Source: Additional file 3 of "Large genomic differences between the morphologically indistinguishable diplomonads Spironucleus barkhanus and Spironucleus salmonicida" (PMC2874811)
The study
The authors compare two related diplomonads, flagellated protists with two nuclei that live in oxygen-poor places: Spironucleus barkhanus, a commensal of freshwater fish, and Spironucleus salmonicida, a parasite of salmonid fish. Most of the work is on expressed sequences, sequence variation and genome size; a few movies document the living cells.

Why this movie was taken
It is part of the basic description of the cultured organisms. It shows live S. barkhanus, untreated as far as is stated, filmed with a 20x lens; a companion movie shows S. salmonicida. The isolate came from the gall bladder of a wild grayling and was grown without other organisms at 4 °C in TYI-S-33 medium with bile. The cells have six anterior flagella. The image is a single greyscale panel that looks like transmitted light, with no fluorescent marker mentioned. There is no printed clock or scale bar; frame interval, pixel size and temperature during filming are not given. The paper does not identify the clumps of material in the view.

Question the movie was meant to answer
What do live S. barkhanus cells do in culture, and do they move, and if so how?

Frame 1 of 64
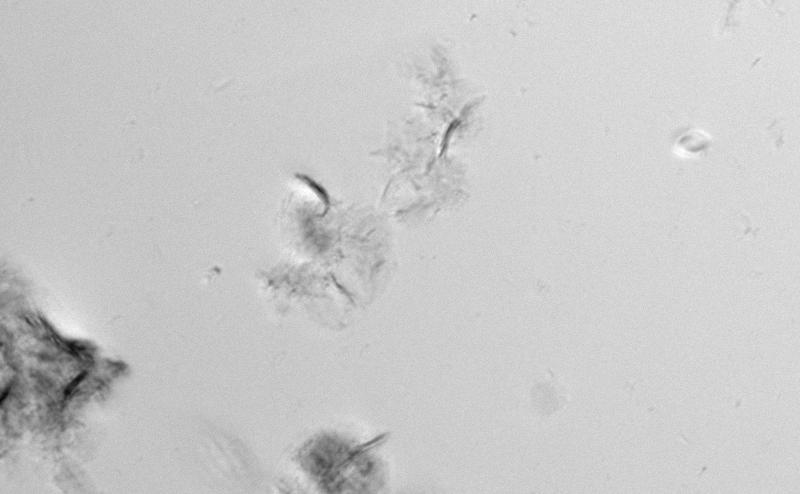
Spironucleus barkhanus is a free-swimming diplomonad, a single cell with two nuclei and a paired flagellar apparatus. Six flagella beat from the anterior end, and from other work on Spironucleus two recurrent flagella run back through the body and trail behind. Axonemal dyneins bend these flagella using ATP, which diplomonads make largely by fermentation, without conventional oxygen-respiring mitochondria. In a fish's gall bladder or gut, swimming probably helps such a cell reach food and hold its place in moving fluid. The movie asks whether cultured, untreated cells move this way, or instead glide, attach or stay still.

At the start, the best candidate for a cell is the small, smooth-edged, refractile oval lying alone in open medium, well away from the clumps; its outline fits a compact trophozoite, the feeding and swimming form. Its flagella cannot be resolved here, and neither the nuclei nor which end is anterior can be identified. The much larger, irregular clumps carry dark needles and feathery fibres, so they are more likely precipitate from the bile-containing medium, or aggregated debris, than cells, although cells could be hidden among them. One frame cannot show motility; displacement of the oval independent of the clumps would be the first evidence of swimming rather than drift.

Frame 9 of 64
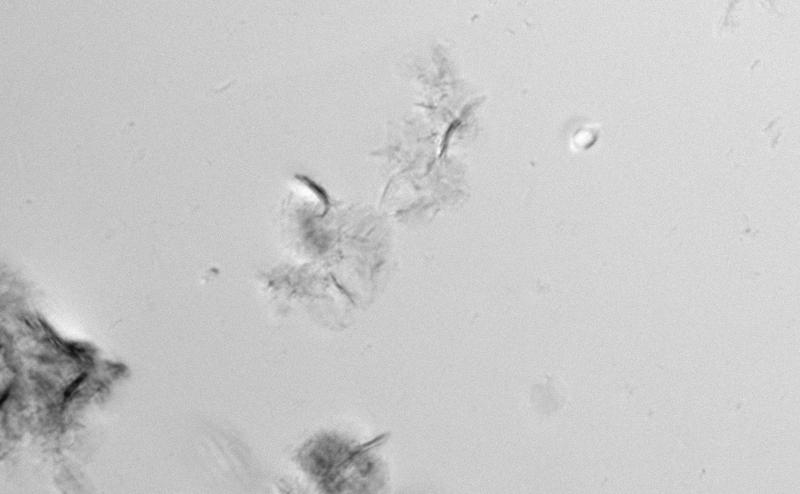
The oval is a live S. barkhanus cell and it is swimming. It covers roughly three body lengths in eight frames toward the central clumps, which stay put, while nearby specks barely shift, so bulk flow cannot carry it. The cell advances at every step, but along a curved path, swinging to one side and then back.

Its profile alternates between a long oval and a compact, nearly round, bright form, sometimes within a single frame interval. That fits a body rolling and tilting as it advances, so that we see it broadside and then more end-on; moving through focus would add to the brightness changes. Such wobbling is probably the product of flagella beating around an axis that is not quite aligned with travel. In several frames the trailing end looks tapered, suggesting the posterior, where recurrent flagella emerge in other Spironucleus work, but the beat itself is unresolved. Nothing here shows that the cell senses the clumps.

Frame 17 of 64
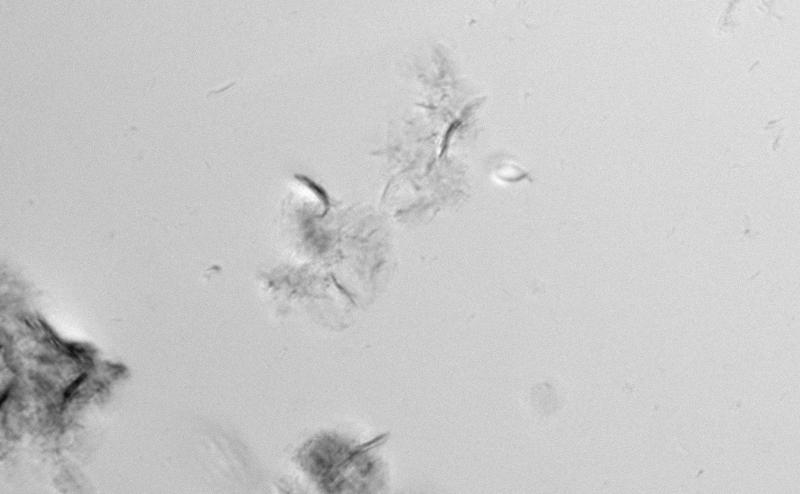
The S. barkhanus cell keeps swimming toward the central clumps, gaining about two and a half body lengths while zigzagging across its line of travel. Its body axis swings with the path: the blunt end leads as the cell veers one way, turns as it veers back, then turns again, while the tapered end stays broadly behind. This strengthens the view that the blunt end is anterior, where the six flagella beat.

Progress is uneven. Around frames 10 to 12 the cell nearly stops and steps sideways, once with a compact, round profile, while still in open medium; then it speeds up. Coupled turning and sideways swing is what a helical swimming path would look like in projection, probably because flagellar thrust is off-axis and also rotates the body; alternating steering strokes are also possible.

The cell also swims over a small suspended particle, which by the current frame lies at its tapered rear, displaced by about a third of a body length in two frames. The fine point at the rear is therefore at least partly this particle and cannot be taken as a flagellum. The particle is probably drawn along by the wake, or caught by unseen trailing flagella. The cell now nears the upper clump without visible contact or slowing, so attraction to it remains unproven.

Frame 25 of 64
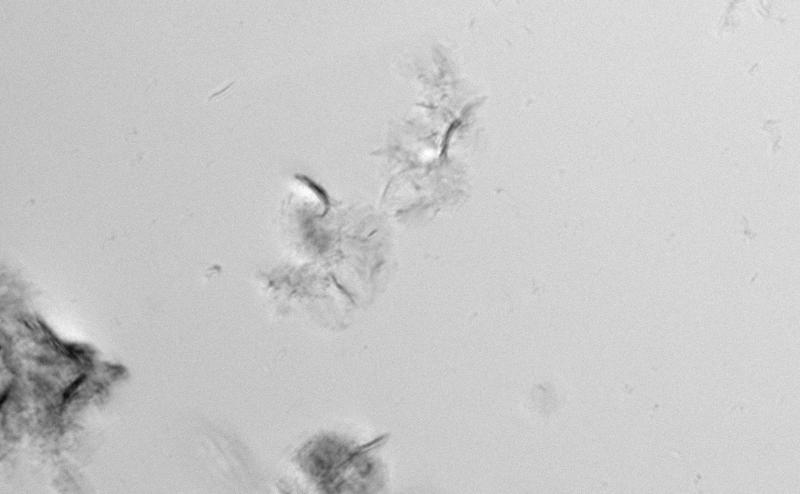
The S. barkhanus cell reaches the upper clump, turns and swims on across it, covering about two and a half body lengths. Its forward progress nearly stops at the clump's edge, just as its profile shrinks from a tapered oval to a bright, round disc. The cell has probably tilted until its long axis points along the line of sight, so some of its travel may be in depth; a brief obstruction by the clump's fibres could also slow it. It then lengthens again on a new diagonal heading and speeds up past the dark needle, finishing as a blurred, fainter bright patch on the far side.

The small particle at its rear comes apart from the body outline, follows about one body length behind for several frames, then is left almost still outside the clump. Wake flow could pull it; so could long trailing flagella too fine to see here.

The clump's fibres and needle do not visibly shift, which favours passage above, below or through loose gaps over pushing against a firm mass. The tilt and turn fit the helical swimming proposed earlier, although contact steering is possible. The cell neither stops nor visibly attaches, so feeding or attraction remains unsupported.

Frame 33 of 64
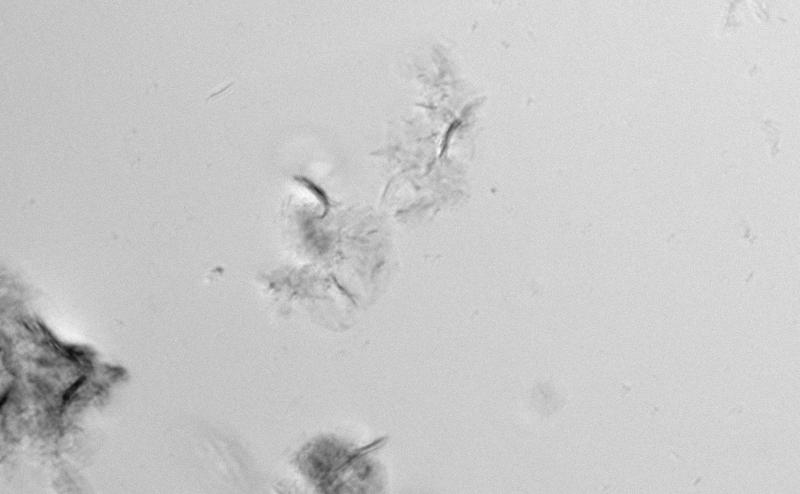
The S. barkhanus cell swims out of the upper clump into the open gap and on toward the curved needle of the neighbouring clump, without attaching. The fibres it leaves stay in place, which supports the idea that it slipped over, under or loosely between them.

Swimming is clearly three-dimensional here. Just clear of the clump, the cell is a bright, slanted oval; it then shrinks to a round spot and fades as a surrounding ring widens, while the stationary clumps remain as sharp as before. The cell is therefore leaving the focal plane, probably with its long axis tilted into depth; its continued movement argues against lysis. Its projected path also bows to one side and back at a fairly steady pace, slowing slightly at the end. This fits a helical course, although a gradual steering turn would look similar. Some of the final slowing may be travel in depth rather than weaker flagellar thrust.

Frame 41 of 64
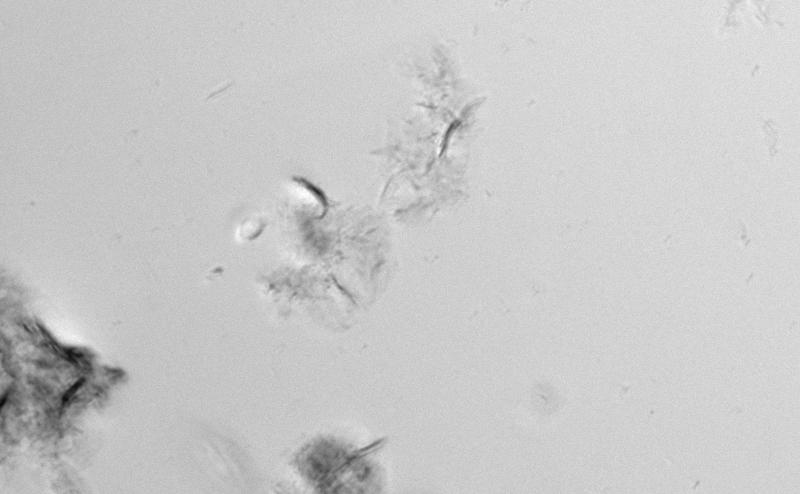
The S. barkhanus cell swims around the outer end of the curved needle and leaves the second clump for open medium, covering nearly three body lengths without attaching. It comes back toward focus on the way: the faint, ringed patch tightens into a bright disc beside the needle, then an oval with a distinct edge. This recovery confirms that the earlier fading was travel in depth, not lysis.

Progress is uneven again. The cell slows for single frame intervals, once as it approaches the needle's end and once alongside it, while its profile is compact or round; between and after these pauses it advances at its usual pace, and it moves off faster as it lengthens. A round profile with slow projected travel is expected when the body points into depth, but here the cell also makes full-length steps while round, so end-on tilt cannot be the whole explanation. Its long axis then swings sharply within a single frame, consistent with a rolling, wobbling body.

The cell also slowed in open medium before it reached the clumps, so glancing contact with the needle may redirect it but is not needed to slow it. The needle does not visibly move, and no flagellar beat is resolved.

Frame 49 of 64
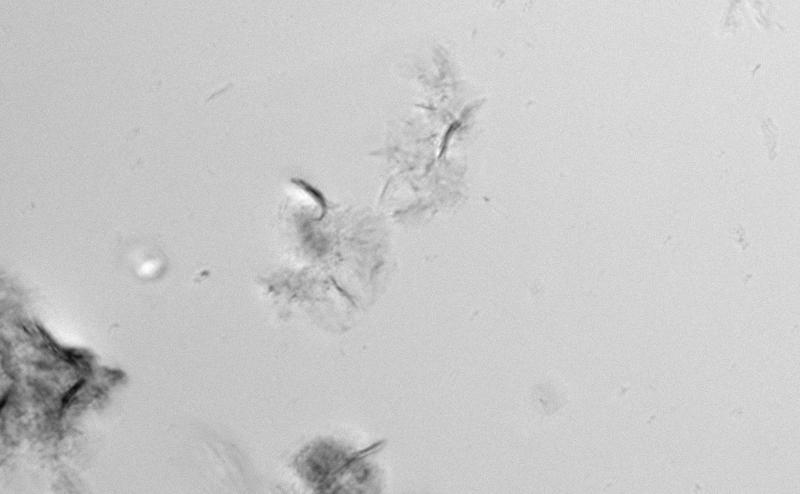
The S. barkhanus cell swims on through open medium, covering about three body lengths toward the large clump near the edge, still well short of it. Its path bends first to one side, swings back and then straightens, while its long axis rotates almost from step to step. In mid-turn a tapered end points backward, again supporting a blunt, flagellated anterior.

This wobble continues away from any clump, so contact is not needed to produce it; off-axis flagellar thrust on a rolling body remains the better explanation. The cell then rounds into a bright disc that blurs within a widening ring, probably tilting and leaving focus again. It slows only modestly while round, so end-on tilt alone may not explain the earlier pauses.

The cell displaces a second, darker particle by a little over a third of a body length along its swimming direction. The particle starts to move while the body is still about one body length away, shifts most as the blunt end reaches it, and nearly stops once the cell has passed. The neighbouring clump creeps only a small fraction of that distance, so drift cannot explain the shift. Flow from the beating flagella, or contact with flagella too fine to see, probably pushes it; the cell does not carry it away.

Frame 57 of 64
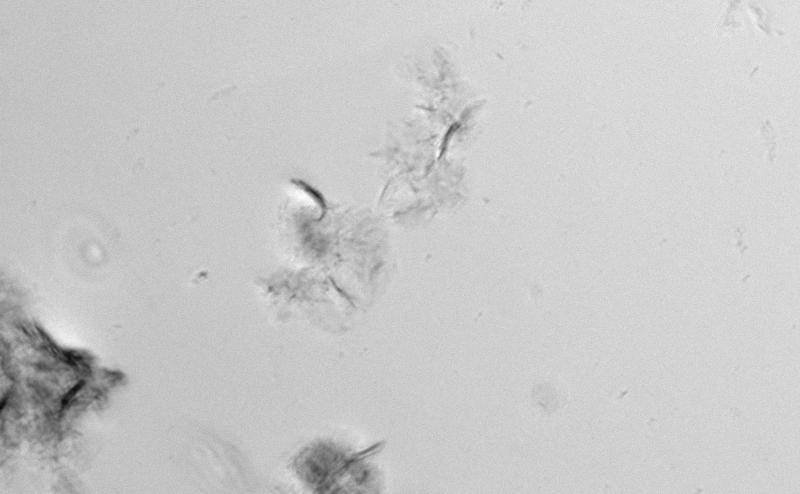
The S. barkhanus cell swims on past the large clump but gains only about one and a half body lengths, as its path turns increasingly into depth. It first comes back to focus, its blurred disc sharpening into a bright oval whose narrower end points back along the path. The long axis swings steeper while it advances, then the cell rounds up, jumps back more than half a body length in one frame interval and resumes forward travel, fading inside a widening ring.

The clumps stay fixed during the backstep, so the cell itself moved. A helical path seen nearly along its axis would project as loops with brief backward segments, so this fits off-axis thrust; a short change in flagellar beat is also possible. No contact is visible, so earlier stalls beside clumps need not have been collisions.

The dark particle barely moves now that the cell has passed, favouring flagellar flow or contact over drift as the cause of its earlier shift.

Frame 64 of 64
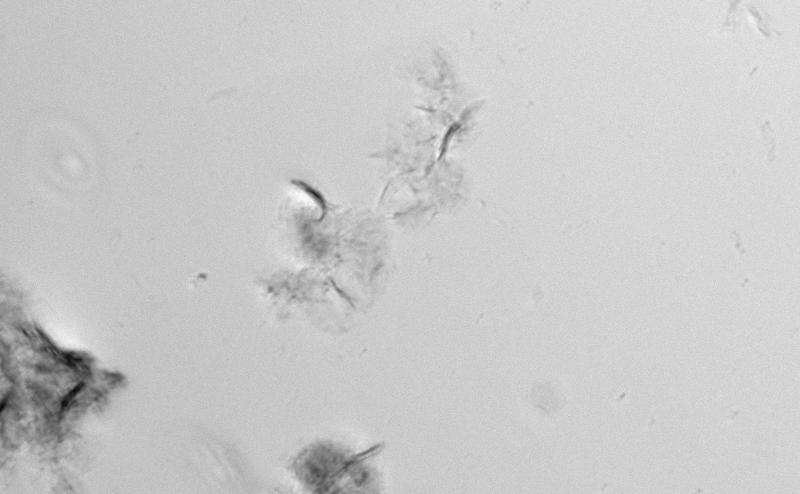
The S. barkhanus cell turns sharply and swims away from the large clump through open medium, covering roughly three body lengths on a new course, nearly at right angles to its overall path so far. It first partly retraces its last step, then lengthens into an oval and makes one long stride of most of a body length along its long axis. It carries on at a more ordinary pace, rounds and veers sideways, resumes its course and slows again at the end. This uneven rhythm with no clump in contact again favours off-axis thrust on a rolling body over collisions, though changes in flagellar beat remain possible. The turn has no visible trigger.

The cell also fades within broad rings while the clumps stay sharp, so it is now far from the focal plane; some of the last slowing may be travel in depth, and its projected position is less certain than before.

Over the whole movie, this one cell keeps swimming on a curving three-dimensional path, without lasting attachment. That shows active motility in culture, probably flagellar. A helical component is plausible, but the swings do not repeat at one clear interval. The beat, handedness and true speed remain unmeasured, and attraction to the clumps remains unsupported.

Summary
Spironucleus barkhanus swims as a single flagellated cell. Axonemal dyneins use ATP to bend the flagella; in the related S. salmonicida that ATP probably comes from glycolysis and hydrogenosomes, without aerobic mitochondria [PMC3916229]. The flagella are not resolved here, so their role comes from known anatomy and from the study's close-up movie of this species, where a cell moves blunt end first with long flagella trailing from its pointed end. The frame interval is not given, so times are frame numbers.

One cell travels a net 18 or so body lengths, typically about half a body length per frame. Through frame 17 it zigzags toward the central clumps, blunt end leading and tapered end trailing, and swims over a small particle. It crosses the upper clump around frames 19–28 and is far out of focus near frame 33. By frame 41 it has refocused and rounded the curved needle. It swims on through open medium to frame 49, pushing a second particle, loops with a brief backstep past the large clump by frame 57, then turns sharply and moves away strongly defocused by frame 64.

Its body rolls, tilts and changes depth throughout, probably because flagellar thrust is off-axis. The clumps creep slightly and unequally over the movie, but by only a fraction of a body length.

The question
Live S. barkhanus does move in culture: this cell swims actively and keeps swimming, without lasting attachment. The movie answers "do they move" clearly for this cell. Frames 1–17 show it crossing open medium while the central clumps stay nearly still, and frames 17–64 show it turning and continuing past them. Its passage through different depths, clearest around frames 33, 49 and 64, argues against surface gliding.

The movie answers "how" only partly. Changing orientation and a curving path suggest flagellar swimming with a rolling body. Helical swimming is possible, but no beat, complete helix or regular pitch is resolved. Speed cannot be calculated without scale and timing, and one cell cannot represent the population. Feeding, division and attraction are not shown.

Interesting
1. The cell slows for brief moments, in open medium as well as beside clumps, and steps back once between frames 49 and 57. It tends to be a little slower when its profile is round, but often moves at full pace while round, so end-on tilt is at best part of the cause. A rolling body on a helical path could contribute; changes in beat or steering could too. Confidence in a regular helix is low, because the swings do not repeat at one clear interval. Three-dimensional tracking with high-speed imaging of the flagella would test it.

2. Two small particles are displaced as the cell goes by. One follows behind the tapered end for about a body length between frames 15 and 22, then almost stops; the other is pushed forward by over a third of a body length between frames 41 and 46, starting before the body reaches it. Both shifts far exceed the nearby creep of the clumps. Flagellar flow, wake or contact with unseen flagella probably moved them, perhaps a clue to how the cell stirs nearby food. I am moderately confident that the cell is the cause, less so of the mechanism. Tracer beads around many cells, with cell-free controls, would test this.

3. The cell crosses fibrous material without stopping or visibly dragging it. It may pass at another depth or swim easily through loose fibres, and may show no attachment response to this material. Confidence is low from one cell. Depth-resolved imaging and comparison of many cells near bile precipitate, bacteria and fish mucus would separate these possibilities.

